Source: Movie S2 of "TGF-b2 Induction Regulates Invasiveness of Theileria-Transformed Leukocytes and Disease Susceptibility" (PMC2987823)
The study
The authors work with bovine leukocytes infected and transformed by the parasite Theileria, and test what TGF-b signalling does in their invasiveness, adhesion and motility.

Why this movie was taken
It is the inhibitor-treated member of a pair; Movie S1 shows untreated cells. T. annulata-transformed bovine macrophages (cattle breed and line not stated for this movie) were seeded on glass and kept 48 h in growth medium with 10 µM SB431542, a TGF-b receptor I (ALK5) inhibitor, re-added after 24 h. Single panel, live transmitted-light (DIC) imaging, greyscale, with no fluorescent marker. Scale bar 10 µm. Timing is uncertain: the caption gives 1 min intervals, 150 min in total, shown at 10 frames/s; the Methods say 30 min. The printed clock runs only from 0 to 3.4 s and probably shows playback time. The file has 103 frames but only about 35 distinct ones, so repeated images are expected.

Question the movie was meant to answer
What do the shape, edges and movement of infected macrophages look like while TGF-b receptor signalling is inhibited, for comparison with untreated cells?

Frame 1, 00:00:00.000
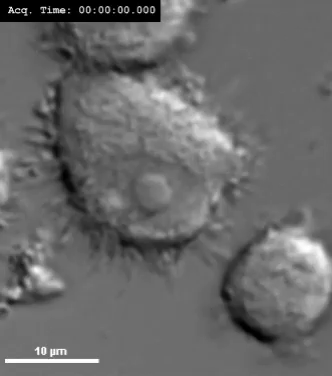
These are bovine macrophages that *Theileria annulata* keeps proliferating and invasive. Known from other work, the schizont lives free in the host cytosol (PMC8096294), and infection raises host TGF-β, which drives a rounded, invasive motility programme through Rho-kinase (PMC3782453). Ligand binding lets ALK5 activate Smad2/3, with PI3-K and JNK branches beside it (PMC4625156). SB431542 blocks the ALK5 kinase; after 48 h, any effect probably includes altered gene expression as well as acute signalling. The test is how the edge and cell body behave without that input.

At the start, the central macrophage is a thick, compact cell about 20 µm long, fringed on most sides by short, fine projections a few micrometres long. These are probably filopodia or retraction fibres touching the glass; their movement should help separate the two. It shows no broad, flat lamellipodium and no single dominant front, so it is not obviously polarised for migration. The smooth region around a 4 µm round body and a fainter, smaller one is probably the nucleus with nucleoli; DIC does not identify the parasite. The smaller neighbour is nearly round, probably less spread, with one small protrusion beside the gap to the central cell; its motility, like the others', cannot be judged yet.

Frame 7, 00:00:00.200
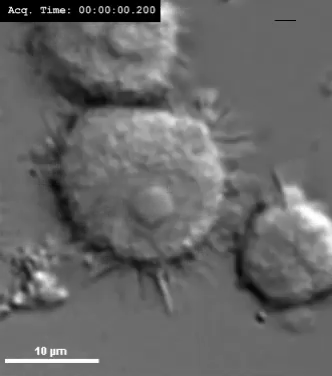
With ALK5 inhibited, these macrophages still remodel their edges actively, and the central cell both shortens and shifts. Its angular body rounds up from about 18 to 16 µm: the border with the upper cell recedes almost 4 µm, while the opposite margin advances about 2 µm and the presumed nucleolus 1-2 µm the same way. A speck on the glass stays put, so this is not stage drift. Cortical actomyosin tension probably drives the rounding. The upper cell's border advances about 4 µm as the central cell's recedes, so pushing by that cell could also contribute.

The fringe now looks mixed. A roughly 5 µm spike reaches beyond the old fringe over previously bare glass, so it is probably an actin-driven filopodium; fibres beside the receding flank could be retraction fibres.

The smaller neighbour moves about 3-4 µm, first tapering toward the central cell from the side where it already had a protrusion, then rounding again and keeping a narrow process. Whether the inhibitor alters these behaviours needs the untreated movie.

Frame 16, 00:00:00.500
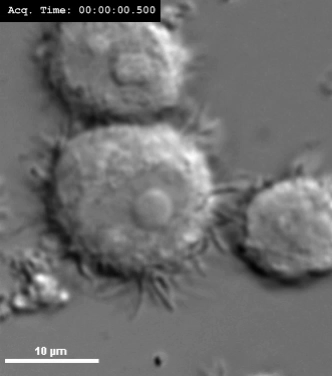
With ALK5 blocked, all three macrophages move, but by different means. The central cell slides away from the upper cell: its shared border and its opposite margin both shift about 1.5-2 µm the same way. Its large presumed nucleolus moves less than 1 µm while the smaller second body moves about 1.6 µm, so the line joining them turns by roughly 15°; the nucleus may be turning inside the moving cell. The upper cell advances by a similar amount and its own presumed nucleolus follows by about 3 µm, so the whole cell is moving. This strengthens the earlier idea that it pushes the central cell, although shared crawling remains possible.

The smaller neighbour loses its narrow process and shifts 2-3 µm in the direction that process pointed. Its opposite edge draws in, briefly trailing a thin strand, probably a retraction fibre, as actomyosin contraction outpaces adhesion release.

On the central cell's free side, the long spike disappears, then several 3-5 µm projections splay out as the cell margin there advances. They are therefore probably filopodia growing by actin polymerisation. Others reach toward the smaller neighbour, but contact is not resolvable.

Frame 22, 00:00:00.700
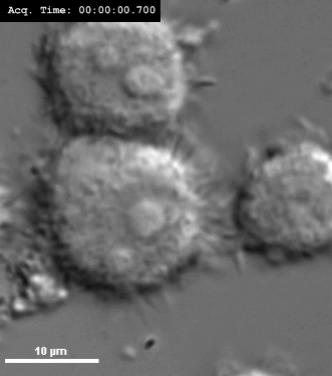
With ALK5 blocked, the small macrophage can still protrude, let go and relocate. It first becomes wedge-shaped, sending a thin sheet about 3 µm long into the gap toward the central cell, the nearest thing yet to a small lamellipodium. The sheet then disappears and the cell rounds up about 3 µm away, on the side where fine processes already projected. Contraction probably outcompeted weak adhesion; a 2 µm rounded bump on the trailing margin may be a bleb.

The central cell keeps sliding: its large presumed nucleolus, its border with the upper cell and its opposite margin all shift about 1.3-1.7 µm the same way, with little change in length. The upper cell follows by nearly 2 µm, which fits pushing or shared crawling better than local contraction. The central cell's second round body swings about 20° around the first toward the free margin, at an unchanged 5 µm spacing, which extends the earlier turn and makes nuclear rotation more likely.

The central cell's free margin advances as its long filopodia shorten. Beside the small cell its flank recedes, so the fibres filling that gap could be filopodia or retraction fibres.

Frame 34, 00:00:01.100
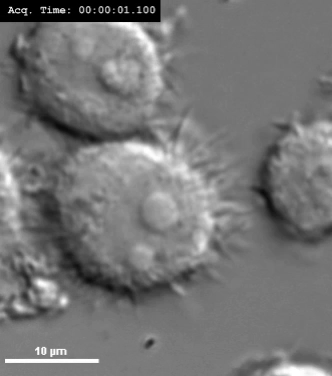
With ALK5 blocked, the macrophages now move independently. The upper cell shifts away early, its presumed nucleolus travelling about 2.7 µm, while the central cell drifts the opposite way across the glass by about 1.6 µm. Diverging paths make each cell's own crawling or contraction more likely than the simple pushing I suggested earlier.

The central cell's flank advances almost 2 µm toward the small cell with 2-4 µm projections ahead of it, so these are mainly filopodia, settling my earlier doubt. On its free side, curved 3-5 µm filopodia splay out, then mostly shorten again, probably because actin growth is not stabilised by lasting adhesion. Fibres beside the departing upper cell may instead be retraction fibres.

The small cell first stretches back toward the central cell, then pulls its edge away by about 2.5 µm, leaving a thin fold that shrinks to a short spike. This suggests contraction overcoming weak attachment. Its rounded bump has gone, consistent with a bleb.

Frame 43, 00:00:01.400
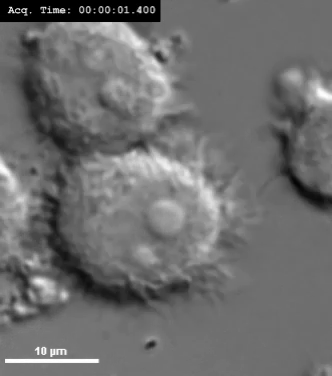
With ALK5 blocked, the small macrophage reaches across the gap, then breaks away and travels farther than its neighbours. Its spikes and the central cell's filopodia first span the gap, with at least one strand apparently reaching from cell to cell, though DIC cannot show whether they adhere. The small cell then shifts about 4 µm in net terms, obliquely away, and the strands vanish. A new 3-4 µm thread trails behind it, probably a retraction fibre. A rounded bump about 3 µm wide appears on its advancing side; this may be a bleb, where pressure lifts membrane off the cortex.

The upper cell reverses, its presumed nucleolus moving about 2 µm back toward the central cell while the line joining its two round bodies turns by about 20°. The shared border and the central nucleolus shift roughly 1 µm the same way, so pushing becomes plausible again. The central cell's own two bodies stop turning toward the free margin and begin to swing back.

The central cell briefly forms a membrane loop and curling projections on its free margins, then shorter filopodia. Its edge remains dynamic without sustaining a broad lamellipodium.

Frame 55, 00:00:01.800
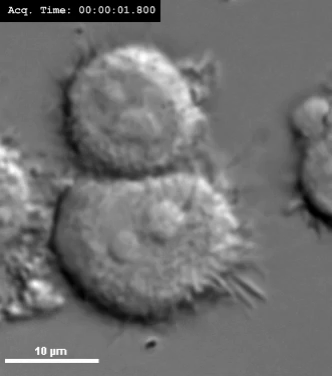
With ALK5 blocked, the upper macrophage keeps contracting and crawling as a compact body. It rounds up, its far side draws in, and its presumed nucleolus travels about 3.6 µm toward the central cell. Debris at its shoulder moves too, so is probably attached to it.

The central cell yields more than it travels: the shared border flattens and recedes about 2.5-3.5 µm and the opposite margin advances about 2.5 µm, yet its large nucleolus stays put. Pushing now looks likelier, though coordinated contraction is possible. Its second round body swings about 25° around the first at a nearly constant 5 µm spacing, in the opposite sense to the turn of the opening intervals. This supports a nucleus that rotates back and forth, perhaps driven by cytoskeletal forces, and supports both bodies being nucleoli.

Its filopodia first lengthen toward the small cell, apparently reaching its edge, then shorten there, while straight 4-5 µm spikes stand out farther along the advancing flank. The small cell withdraws, its whole facing margin briefly breaks into several rounded lobes, it comes back as a wedge, then rounds with one 3 µm bump, consistent with repeated blebbing and weak adhesion.

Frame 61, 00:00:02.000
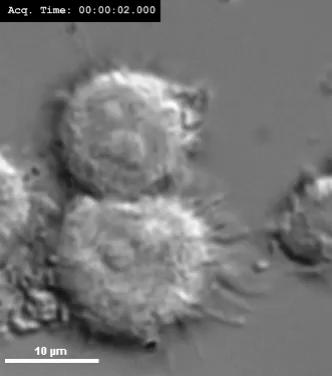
With ALK5 blocked, the central macrophage now contracts strongly while the whole group keeps crawling. Its flank facing the small cell first sends out a roughly 7 µm projection over bare glass, probably a filopodium. That flank then pulls back, for about 3 µm in total, and the cell narrows from about 19 to 16 µm. Several 3-5 µm strands remain where the cell body had been, so many are probably retraction fibres held by residual adhesions.

The upper cell, its presumed nucleolus and shoulder debris travel 2-3 µm together toward the central cell. The shared border recedes by a similar amount, while the opposite margin advances 2-3 µm to stationary debris; this again fits pushing, though coordinated crawling is possible. The central cell's smaller round body shifts only about 1 µm and stays sharp. Its large nucleolus becomes indistinct in the last step, perhaps because the thickening, contracting flank lifts it out of focus, so the turn of the pair cannot be followed there.

The small cell loses its rounded bump, consistent with bleb retraction, and moves about 4-5 µm, extending a pointed edge toward the central cell without resolvable contact.

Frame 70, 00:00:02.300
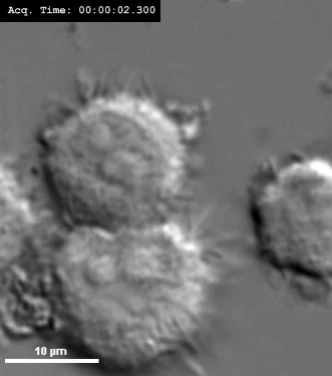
With ALK5 blocked, the upper and central macrophages keep crawling together, mostly late in the interval. The upper cell's presumed nucleoli travel 2-3 µm toward the central cell. The central cell's smaller round body, its shared border and its opposite margin shift 2-3 µm, with little change in cell length. Whole-cell displacement now fits pushing or shared crawling better than contraction alone. The upper cell also broadens sideways by about 2 µm, and 2-3 µm fibres stand out behind its withdrawing margin, probably retraction fibres. Its shoulder debris lags, so the attachment I inferred is loose at best.

The central cell's long strands disappear early, so any residual adhesions were short-lived. A curved strand then spans most of the gap to the small cell before fine, straight spikes replace it, probably filopodia. Its large nucleolus briefly sharpens again, favouring a focus change over loss. It now lies level with the smaller body, roughly 4 µm away, so the pair has turned about 20° further since it was last clear; the back-turning nucleus has about regained its opening orientation.

The small cell moves 2-3 µm closer and forms a lobe underneath, possibly a bleb.

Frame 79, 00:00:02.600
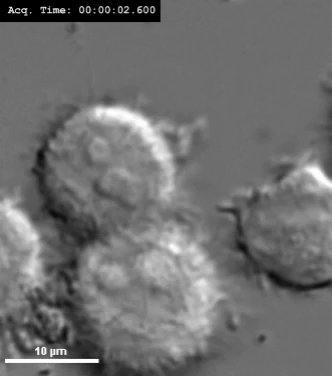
With ALK5 blocked, the central macrophage moves obliquely toward the small cell instead of simply being carried along the upper cell's path. Its presumed nucleoli shift about 1 µm, partly sideways, while the upper cell's travel almost 2 µm toward the shared border. This weakens simple pushing by the upper cell. The macrophage on the central cell's other flank advances about 4 µm, mainly alongside it, and the adjacent clump of debris moves too while distant debris stays fixed, so contact forces there may contribute. Strands spanning that widening gap are probably retraction fibres, perhaps mixed with filopodia. The central nucleoli briefly sharpen and keep their roughly 5 µm spacing, and the line joining them no longer turns.

The small cell absorbs its underlying lobe early, consistent with bleb retraction, then advances about 2 µm toward the central cell behind 2-3 µm spikes, probably filopodia; its upper margin becomes angular. The central cell's long filopodia give way to a short, dense fringe, so its protrusions remain transient, with no broad lamellipodium.

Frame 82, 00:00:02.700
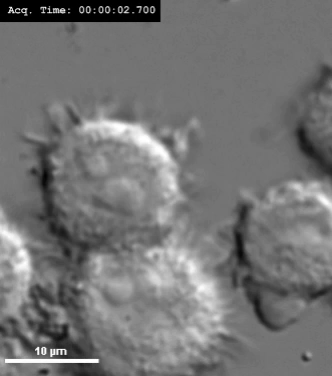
With ALK5 blocked, the small macrophage pushes out a large, smooth, organelle-poor lobe, about 5-6 µm wide and 4 µm deep, from its underside within a single time step. It is probably a bleb, in which cortical contraction drives fluid into membrane detached from the actin cortex; its somewhat pointed outline means a thin spreading sheet is also possible. The cell's pointed upper margin and facing spike disappear as the body rounds and shifts about 1 µm toward the lobe, repeating its cycle of weakly anchored protrusions.

The upper and central cells move together again. Their presumed nucleoli, shared border and the upper cell's far margin all shift about 1-1.5 µm the same way, so pushing or shared crawling regains some support. The upper cell's two nucleoli keep their spacing but turn about 15°, a modest sign of nuclear rotation.

New 2-3 µm spikes on the upper cell's rear corner reach beyond its previous margin, so they are probably filopodia, not just retraction fibres. Another macrophage advances nearly 3 µm toward the group from beyond the small cell.

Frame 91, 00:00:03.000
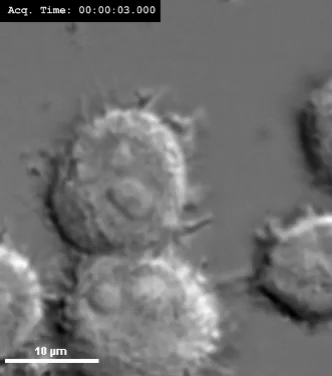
With ALK5 blocked, the small macrophage takes back its large lobe within one time step. This fits bleb retraction, in which cortical actin reforms under the membrane and contracts, usually over 1-2 min in other cells (PMC4632591). Short spikes then fringe that underside, as they might where an attached sheet had withdrawn, so the lobe's identity stays open. A pointed corner reaches toward the central cell, before the body rounds again and shifts 3-4 µm obliquely away. A strand about 4 µm long finally spans the widened gap, perhaps a retraction fibre or a cell-to-cell tether; DIC cannot show adhesion.

The upper cell elongates from about 13 to 15 µm. Its two presumed nucleoli turn steadily by about 30°, reversing the turn of the previous step; the nucleus may be rotating back and forth, or the whole cell may be reorienting as it lengthens. On one flank its granular cytoplasm withdraws, leaving a smoother marginal zone, possibly a bleb or thin lamella. The spikes at its rear corner disappear, while a 3-4 µm projection, probably a filopodium, appears beside the shared border.

The central nucleoli move 1.5-2 µm obliquely away while the upper cell's large nucleolus moves less than 1 µm, so simple pushing by the upper cell explains little here.

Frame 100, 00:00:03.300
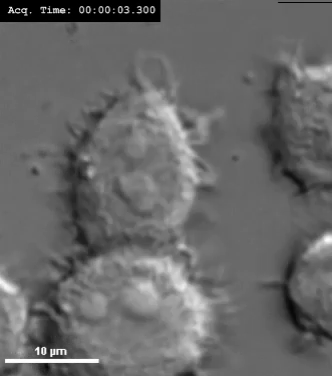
With ALK5 blocked, the upper macrophage stretches and narrows, pointing away from the central cell. It lengthens from about 15 to 17 µm, and a 4 µm membrane loop appears at its tip in the last step, perhaps a curled fold or thin-walled bleb. Its smooth marginal zone retracts first, leaving radiating spikes; some lie over the vacated area, as retraction fibres would, while others reach farther and may be filopodia. The axis between its presumed nucleoli wavers, then turns a further 10-15° as the cell lengthens, so whole-cell reorientation could explain it as well as nuclear rotation.

The central nucleoli shift about 1.5 µm, partly away from the upper cell, whose large nucleolus moves about 1 µm, partly the opposite way. This again argues against pushing.

The small cell retreats 3-4 µm. Its connecting strand fades to a thin bridge for one step and is then gone, as a weak tether would give way, and an underside bump swells and largely subsides, consistent with blebbing. The macrophage beside it throws out a fringed tongue, retracts it, yet advances about 3 µm. Protrusion therefore persists under inhibition; any inhibitor effect needs the untreated comparison.

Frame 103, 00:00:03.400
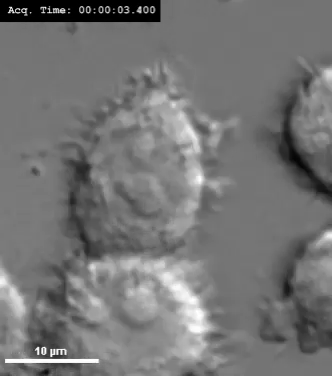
With ALK5 blocked, the macrophages end the movie still remodelling their edges. The upper cell replaces its membrane loop with a dense fringe of 1-3 µm spikes in one step, favouring a transient fold or thin bleb over a lasting protrusion. Its body stays elongated and broadens by nearly 1 µm, while its nucleoli shift less than 1 µm. The branched structure on its shoulder persists and reaches about 1.5 µm farther; it sits where the shoulder debris has ridden along with the cell, so it could be that attached material as well as a true actin-filled projection.

The small cell loses its spike and pushes out a cluster of 2-4 µm lobes underneath, probably new blebs, though ruffles are possible. The macrophage beside it changes from angular to round as its facing margin retreats 1-2 µm, consistent with contraction outpacing adhesion.

The central cell's large nucleolus moves less than 1 µm; its second body blurs, probably through focus. Local protrusion thus persists without a broad, stable lamellipodium; only an untreated comparison can show what inhibition changed.

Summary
*T. annulata*-transformed macrophages with ALK5 blocked still run actin protrusion, contraction and adhesion release, but mostly as short-lived, local events. Known from other work, TGF-β in infected cells drives rounded motility through Rho-kinase, and infected macrophages on flat surfaces form persistent lamellipodia (PMC3782453); no signalling is reported directly here.

The central cell begins compact and fringed (0.0 s). It rounds by 0.2 s and narrows strongly around 2.0 s, leaving 3-5 µm strands, probably retraction fibres. It travels from the start, pauses between about 0.7 and 1.4 s, then moves on: its large presumed nucleolus ends about 12 µm from its start. The upper cell's covers a similar distance in the same direction from 0.7 to 3.4 s, while specks on the glass stay fixed. It elongates after 2.8 s. The central cell's two presumed nucleoli turn about 60° one way by 1.2 s and about as far back by 2.2 s.

The small cell wanders back and forth, repeatedly rounding. A smooth lobe about 5-6 µm wide, probably a bleb, swells at 2.7 s and is gone one time step later; new lobes appear at 3.4 s.

Clock times are playback times. The untreated Movie S1 has the same 35 distinct images and a clock running at 1 min per image, so this movie probably spans about 34 min.

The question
Inhibited macrophages are compact and rounded to oval, edged by changing 1-5 µm spikes, with occasional longer filopodia, probable retraction fibres and blebs. None sustains a broad lamellipodium or an obvious single front. They remain motile: two neighbours move about 12 µm together, while the small cell repeatedly changes direction. Frames 0.0, 0.7 and 2.0 s show fringe and displacement; 2.7 and 3.4 s show blebbing and elongation.

In Movie S1 the central untreated macrophage keeps one flat, fringed lamellipodium about 5-6 µm deep for almost the whole 34 min, ending on a new side. From mid-movie it trails a long, thin tail for over 10 min. Several neighbours show flat skirts too. It travels about 15 µm net, roughly 0.4 µm/min, against about 0.35 µm/min for the inhibited central cell if its images are 1 min apart. The clearest contrast is therefore loss of a stable lamellipodium and polarity, not loss of movement. With a few cells from one field each, the comparison is suggestive, not proof of an inhibitor effect.

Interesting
1. *Paired travel.* The upper and central cells move similarly, staying in contact or nearly so. This could mean pushing, adhesion or a shared cue. The joint displacement is clear; the cause is uncertain, because they sometimes moved apart. Test with sparse versus paired cells, junction labels and traction-force microscopy.

2. *Blebbing beside filopodia.* The small cell forms smooth lobes while the central cell keeps a spiky fringe. The small cell may have weaker adhesion or higher cortical tension. I am fairly confident that the multiple round lobes at 1.6 s are blebs, less so of the 2.7 s lobe, whose tapered outline and spiked aftermath also fit a thin sheet, and of the cause. Test with actin and membrane markers, Rho-kinase or myosin inhibition, and adhesion labelling, with and without SB431542.

3. *A nucleus that turns back and forth.* The line joining the central cell's two presumed nucleoli swings about 60° and returns at a nearly constant 4-5.5 µm spacing, while the cell outline does not turn with it; the upper cell's pair also swings tens of degrees both ways. This could be nuclear rotation driven by the cytoskeleton. The swing is clear, but focus shifts, tilt and parasite bodies could mislead, and the upper cell may simply reorient. Test with DNA, nucleolar and schizont-surface labels in 3D, plus microtubule or dynein inhibition.

